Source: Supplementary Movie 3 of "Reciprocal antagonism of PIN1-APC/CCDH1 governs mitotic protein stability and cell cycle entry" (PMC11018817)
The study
The authors work on human breast cancer cells and ask how the prolyl isomerase PIN1 and the ubiquitin ligase APC/C-CDH1 relate to each other in the cell cycle, using gene knockouts, drugs and live imaging of single cells.

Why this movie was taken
It is one of four matching movies (DMSO, Palbociclib, Sulfopin, AApin). This one shows MCF-7 cells treated with Sulfopin, a covalent PIN1 inhibitor (10 µM in the matching figure). The cells express histone H2B-Turquoise, a constant nuclear marker used for tracking, and mCherry-Geminin(1-110), a reporter degraded when APC/C-CDH1 is active, so a brighter signal means lower APC/C-CDH1 activity. The colours are not stated for the movie; green is probably H2B and red probably the reporter, with orange or yellow nuclei having both. Single panel, 10x objective, widefield, one image every 30 min for about 4 days (195 frames). No clock or scale bar.

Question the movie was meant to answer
With Sulfopin present, what happens over time to the reporter signal, division and survival of individual cells?

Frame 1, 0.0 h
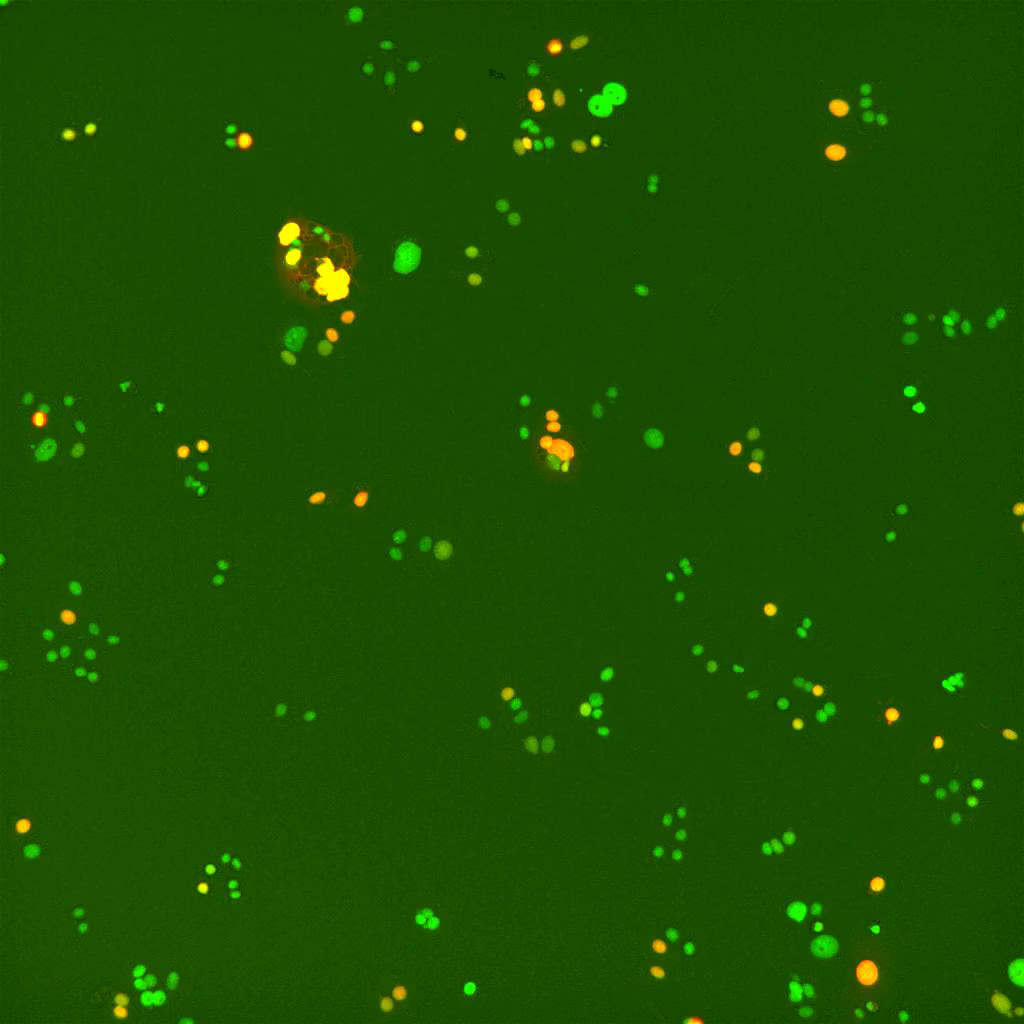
These MCF-7 breast cancer cells are cycling out of step with one another, so the field holds a mixture of APC/C-CDH1 states. APC/C-CDH1 normally tags Geminin for destruction through G1 and quiescence. Around S-phase entry, CDK activity and EMI1 shut the ligase off, EMI1 being its known antagonist through S and G2 (PMC5007458), and Geminin accumulates until APC/C destroys it again in mitosis. Here H2B marks every nucleus, while mCherry-Geminin(1-110), taken from the probable channel assignment, reports when the ligase is off.

About two thirds of nuclei show little reporter, consistent with G1 or G0 and active APC/C-CDH1, although a cell that does not express the reporter would look the same. About a third are reporter-positive, probably in S or G2, and intermediate ones may be just crossing into S. Neighbouring pairs often match in level, as sisters born together would. The cells sit sparsely in small, probably clonal islands, with room to divide. A few have giant nuclei, probably polyploid, and one very large cell or cluster holds lobed, intensely reporter-positive nuclei around a vacuole-like network; these are poor guides to the typical response.

Sulfopin covalently blocks PIN1, which isomerises phosphorylated Ser/Thr-Pro motifs in many cell-cycle proteins. The movie asks whether cells then keep the reporter low, keep dividing, or die. The time of drug addition is unstated and may not have come yet, so this frame is best read as the starting state.

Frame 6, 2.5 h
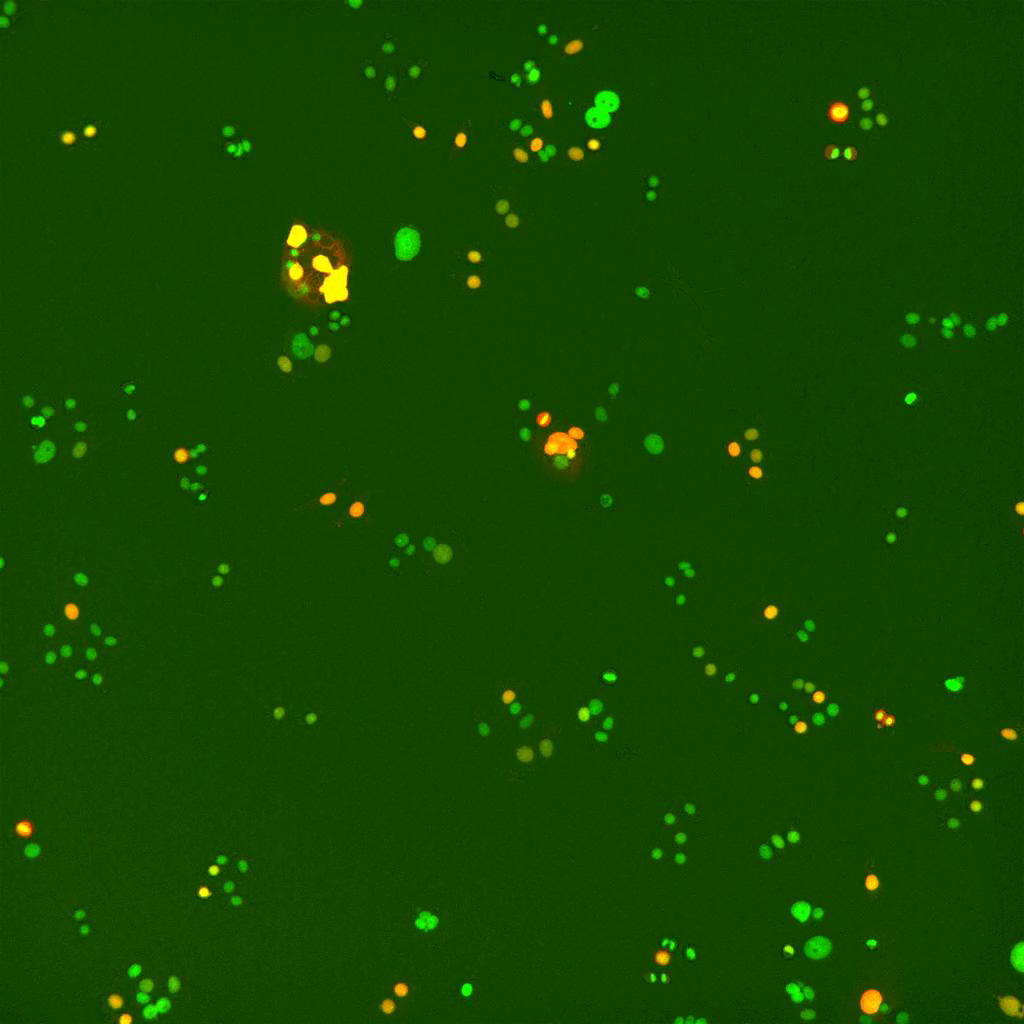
Reporter-positive cells are completing G2 and dividing, the ordinary exit from the APC/C-off state; since the time of drug addition is not stated, this cannot be credited to, or held against, Sulfopin. Beside the vacuolated cluster, two neighbours, probably sisters, divide within about an hour of each other and leave four small, reporter-low nuclei. In the large-nucleus pair at upper right, one cell holds a metaphase plate for about two frames, then separates its chromatids as its partner rounds up. At metaphase the reporter fills the rounded cell because the nuclear envelope has broken down. It then fades within roughly a frame of chromosome separation, so APC/C can destroy it; in other systems CDC20 starts this destruction and CDH1 maintains it into G1.

Other cells move the opposite way: a matched pair to the right of the cluster steadily gains reporter, supporting the S-entry reading of intermediate nuclei.

One cell by the central giant cell lines up its chromosomes by 1.5 h and still holds the plate at 2.5 h, longer than its neighbours. A cell near the right edge is in metaphase at 2.0 h and has just separated its chromatids at 2.5 h with reporter not yet cleared, an ordinary early anaphase. These dividing cells were already committed, so later cycles are the real test.

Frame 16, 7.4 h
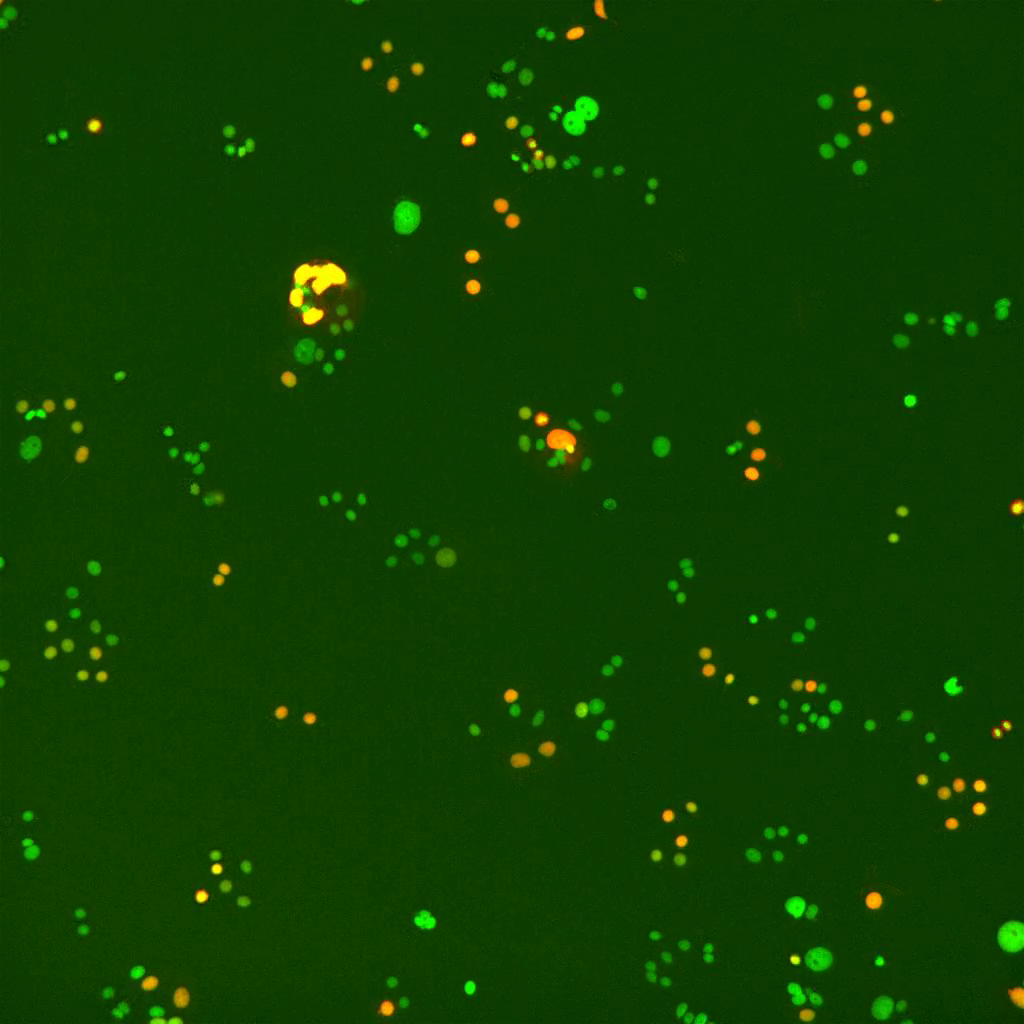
The cells are moving through the cycle in both directions. The reporter-positive pair left of the central giant cell illustrates the exit: one partner enters mitosis, divides, and the other follows about an hour later, leaving four reporter-low nuclei that stay low through 7.4 h. Near the right edge, three reporter-positive neighbours divide one after another at about 2.5, 5.4 and 7.4 h, each through a short, ordinary mitosis. Meanwhile cells that began reporter-low are switching APC/C-CDH1 off. A group of four at the top and the four beside the large-nucleus pair gain reporter almost together, as related cells born at similar times would, probably on entering S. G1 cells are therefore not being held, although whether drug is present yet is unknown.

Not every dividing cell lights up. Just right of that left-hand pair, one reporter-low cell separates its chromatids at 3.5 h without ever showing reporter. Some cells probably do not express it, so a dark nucleus is not always one in G1.

The cell touching the central giant cell keeps its metaphase plate and reporter for about 6 h while neighbours divide, so its delay looks cell-specific. Probably its spindle checkpoint is restraining APC/C-CDC20. I see no wave of death.

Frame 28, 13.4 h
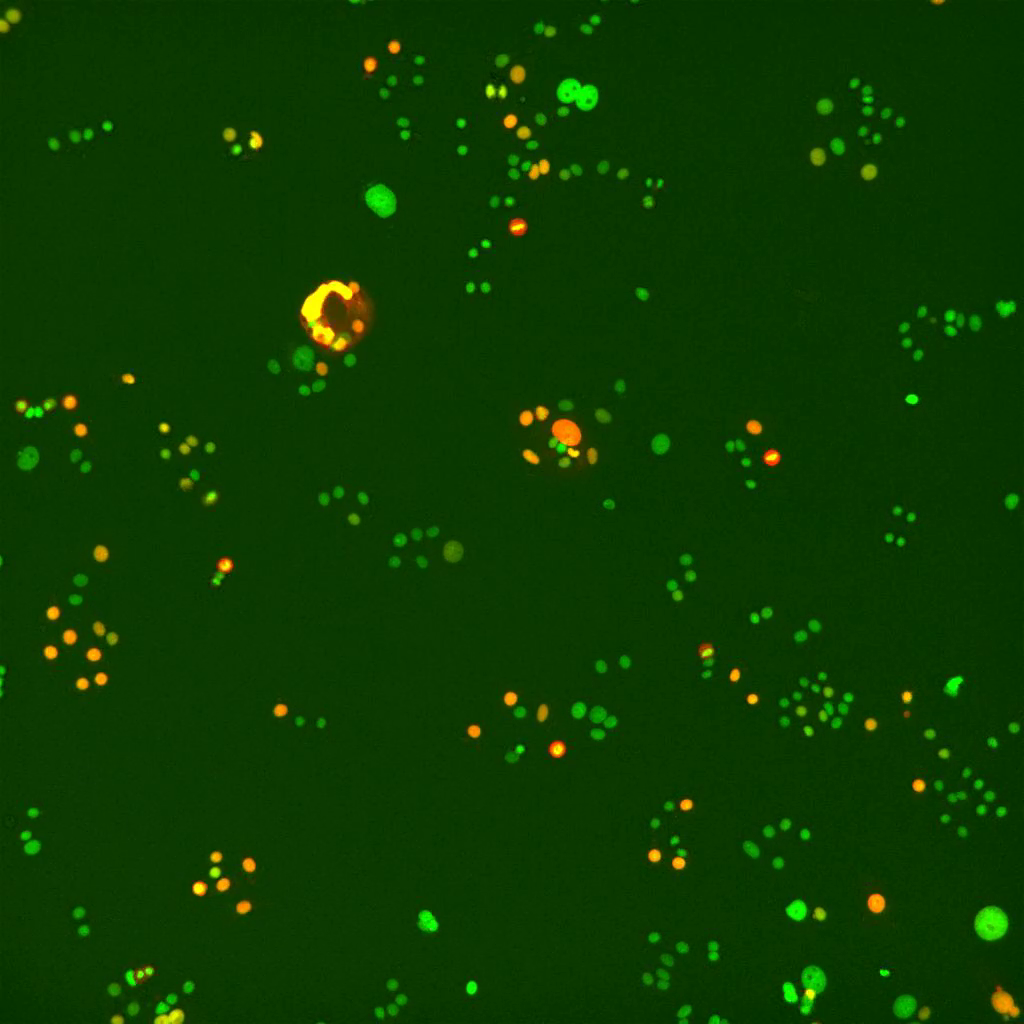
The cells are passing through mitosis in family bursts, so APC/C is being reactivated on schedule. In the two pairs right of the vacuolated cluster, one cell divides between 9.4 and 10.4 h and its partner about 2.5 h later. By 12.4 h one of the upper pair has also lined up its chromosomes and still holds a reporter-filled metaphase at 13.4 h. The reporter-positive quartet at upper right enters mitosis at 10.9 h and divides within about 2 h, leaving about eight reporter-low nuclei.

In the top quartet that gained reporter earlier, two cells have now divided, so cells entering S during the movie can also finish G2. Groups at far left and around the central giant cell are gaining reporter, so ligase inactivation continues too. The Palbociclib movie shows the same free cycling over these hours, which suggests that no drug is acting yet.

The delayed cell beside that giant cell loses its plate at about 8 h without separating chromatids and rounds into a compact, then lobed, reporter-filled nucleus. Its metaphase was real, so it has probably slipped out of mitosis or is still failing in it; retained reporter means that APC/C has not acted fully. I see no widespread death.

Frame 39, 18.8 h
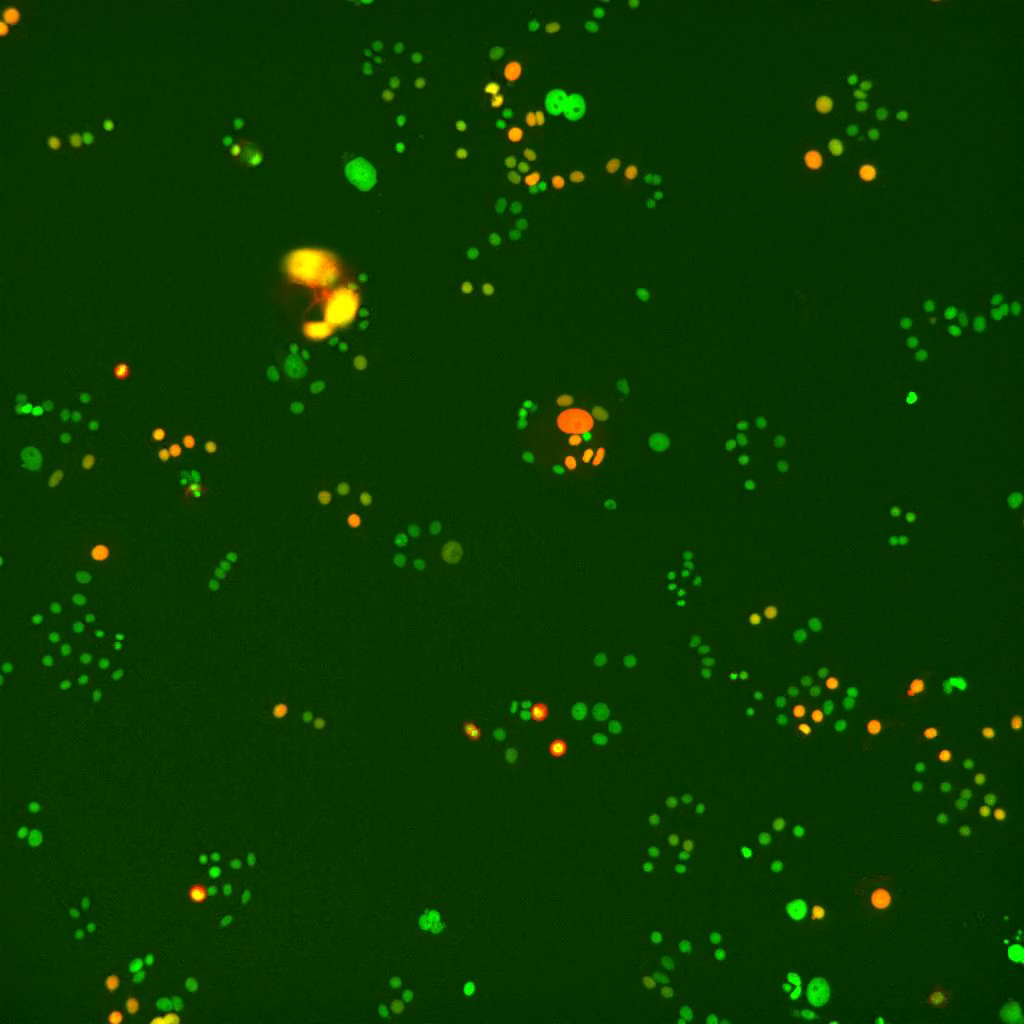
The cells continue to divide in family bursts, and some born during the movie now appear to be starting another cycle. In the far-left colony, reporter-positive cells pass through mitosis mainly between 14 and 18.5 h, leaving about twenty mostly reporter-low nuclei. Beside the central giant cell, two neighbours hold reporter-filled mitoses at 16.8 h and yield small reporter-low nuclei by 17.8 h, so APC/C destroys Geminin quickly at mitotic exit. The delayed cell next to them ends differently: still lobed and reporter-filled at 15.3 h, it loses its reporter by 16.3 h and leaves only small H2B-bright bodies, probably a failed mitosis.

At upper right, the probable daughters of the large-nucleus pair that divided near 2.5 h are gaining reporter. They probably switched APC/C-CDH1 off again and entered S, so this family is cycling freely.

The vacuolated cluster rearranges abruptly into separate reporter-positive masses; focus blur hides whether it is rupturing or attempting mitosis. At lower right, a giant reporter-low nucleus condenses within one frame at about 15.3 h and becomes a compact bright body with fragments nearby, probably death. I see no population-wide loss.

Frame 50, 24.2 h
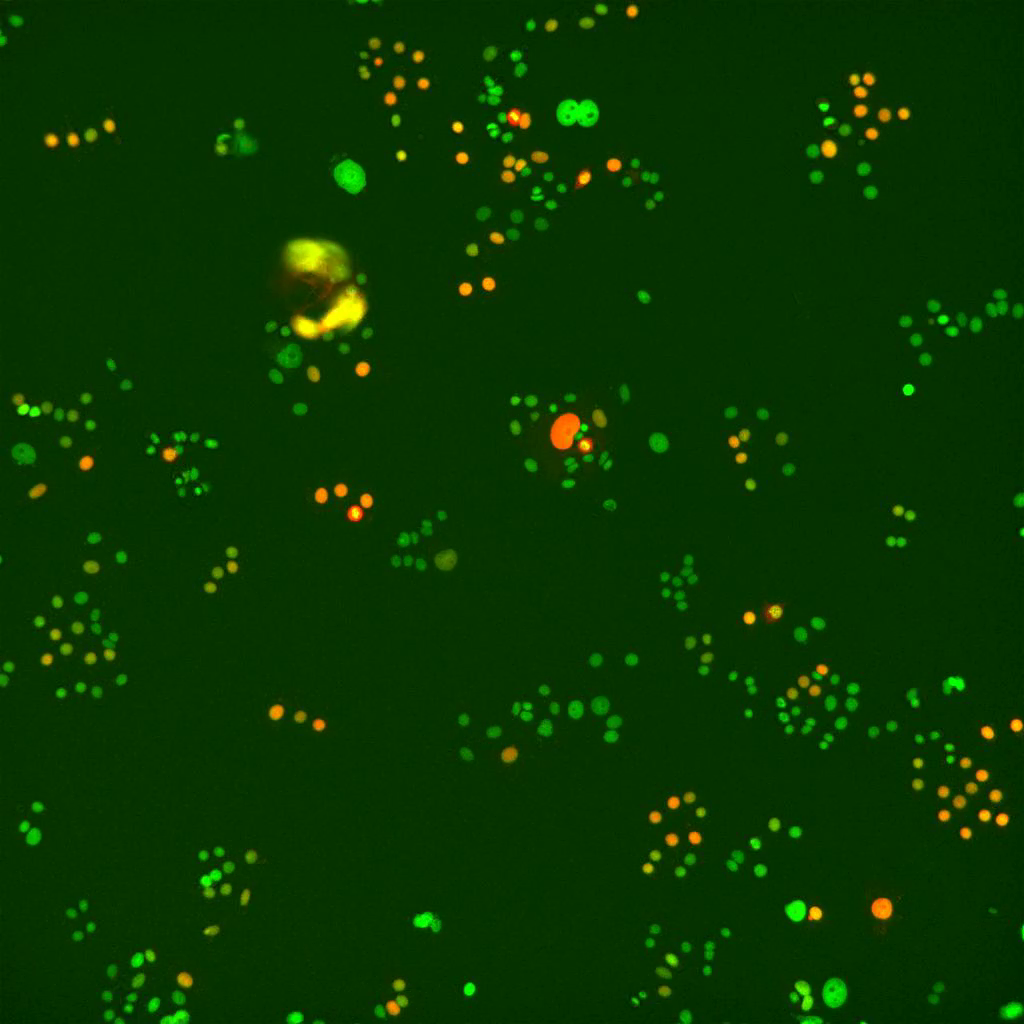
Some cells have now gone from one division to the next within the movie. In the large-nucleus family at upper right, three of the four probable daughters born near 2.5 h divide between about 21 and 24 h. They leave reporter-low pairs, while the fourth stays reporter-positive. That cycle of roughly 20 h means APC/C-CDH1 came on, went off, and APC/C then destroyed Geminin again. Across the field the nuclei have risen from about 220 to 390 in the first day, a doubling every 30 h or so, and the DMSO and Palbociclib movies show similar free growth over the same day. This therefore looks like the untreated rhythm of the culture.

The other cells in that island, born around 13 h, have nearly all become reporter-positive. Much of the far-left colony is starting to rise 6–9 h after dividing, so ligase inactivation still follows a G1-like interval. Small neighbours of the central giant cell divide in quick succession, but the giant nucleus keeps its reporter.

The vacuolated cluster slowly loses reporter relative to H2B without clear daughters. This looks unlike normal mitotic exit; failing synthesis, leakage or delayed degradation are possible. I see no widespread death.

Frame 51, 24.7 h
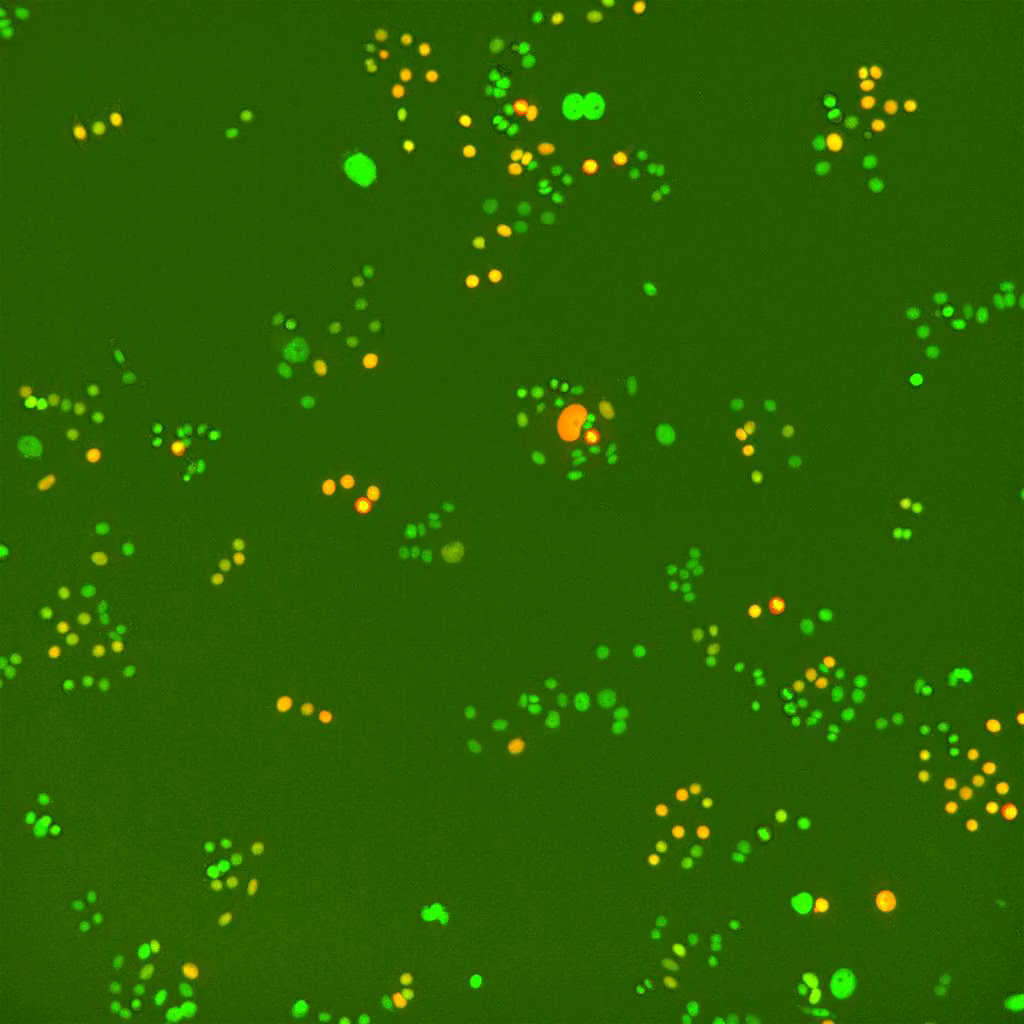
The drug was probably added here, so this step most likely divides untreated from treated cells. Between consecutive frames the field shifts and background rises, and the DMSO, Palbociclib and AApin movies show the same step at the same frame. Up to it, cells in the Palbociclib movie entered S as freely as those in DMSO, which a CDK4/6 inhibitor present from the start should have prevented. A shared handling step for drug addition explains both; the frames cannot prove it.

The vacuolated cluster vanishes without leaving debris, as do the blurred mass at upper left and one reporter-positive cell in the upper-left row. Detachment explains this better than lysis or Geminin destruction, so these losses should not count as Sulfopin-induced death.

Removing the cluster exposes several small nuclei with low to modest reporter. It was therefore probably a loosely attached mass above the monolayer, and my readings of its failing synthesis or mitosis deserve little weight.

The attached cells continue cycling. Mitotic cells in the quartet left of centre and beside the giant nucleus remain reporter-filled, while a cell in the reporter-rich colony at the lower right edge newly rounds up. Because the background has changed, small reporter differences across this step are unreliable.

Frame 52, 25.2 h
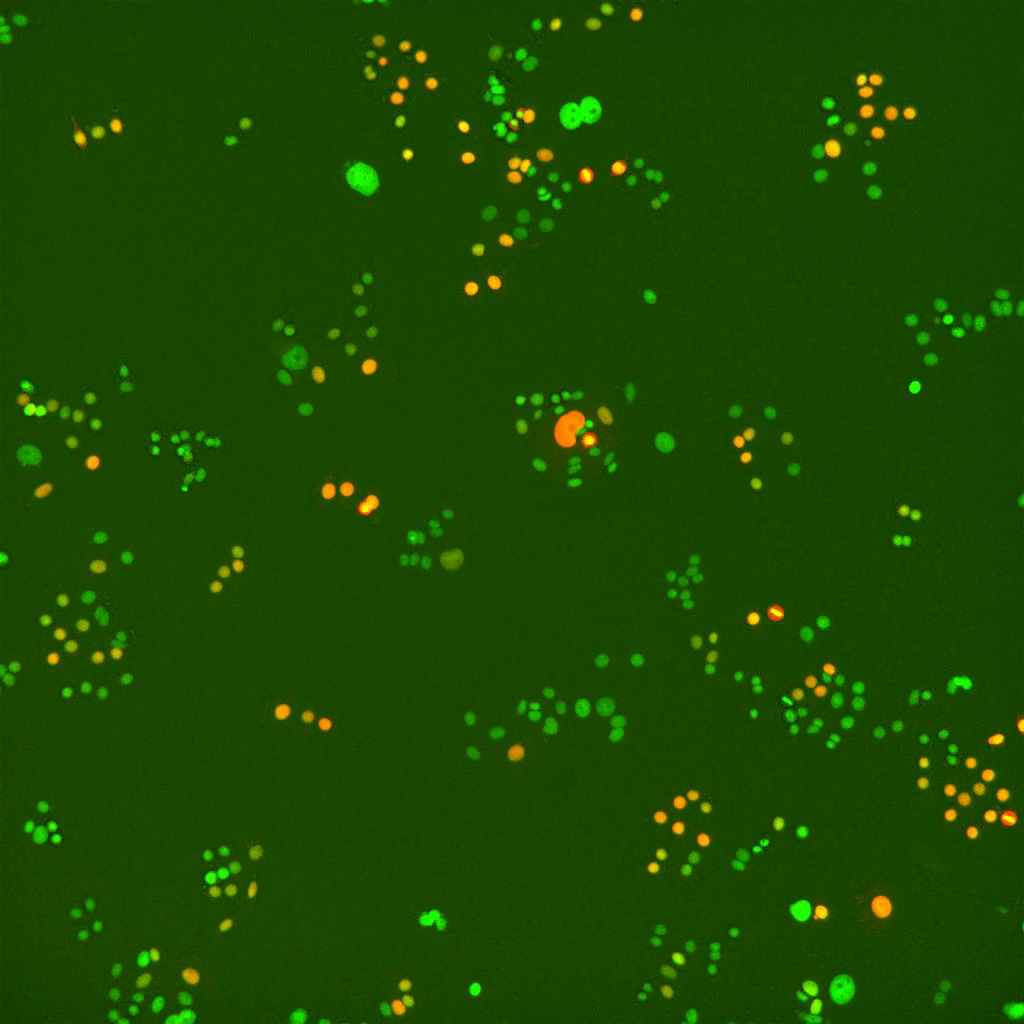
Mitosis runs straight through the handling step, so cells already committed still align chromosomes and switch APC/C on; half an hour after probable drug addition, this says little about Sulfopin itself. In the left colony, the reporter-filled mitotic cell is replaced by small reporter-low nuclei within one frame. The mitotic cell left of the large-nucleus pair near the top is probably caught partway through the same step: two compact chromatin masses have separated, with a dim remnant of reporter beside them, as expected if Geminin is still being degraded.

Other cells are earlier in mitosis. Clear metaphase plates now appear in the cell that rounded up last frame at the lower right edge and in one of the pair right of centre. Below the large-nucleus pair, one cell is rounded with condensed chromatin and its neighbour is rounding up too. All keep their reporter, so anaphase APC/C has not yet acted. The mitotic cells in the quartet and beside the giant nucleus still have not divided. Toward lower right, one cell separates its chromatids with no reporter at all, so it probably does not express it.

The background has fallen again, as after a brief handling step, and I see no wave of death.

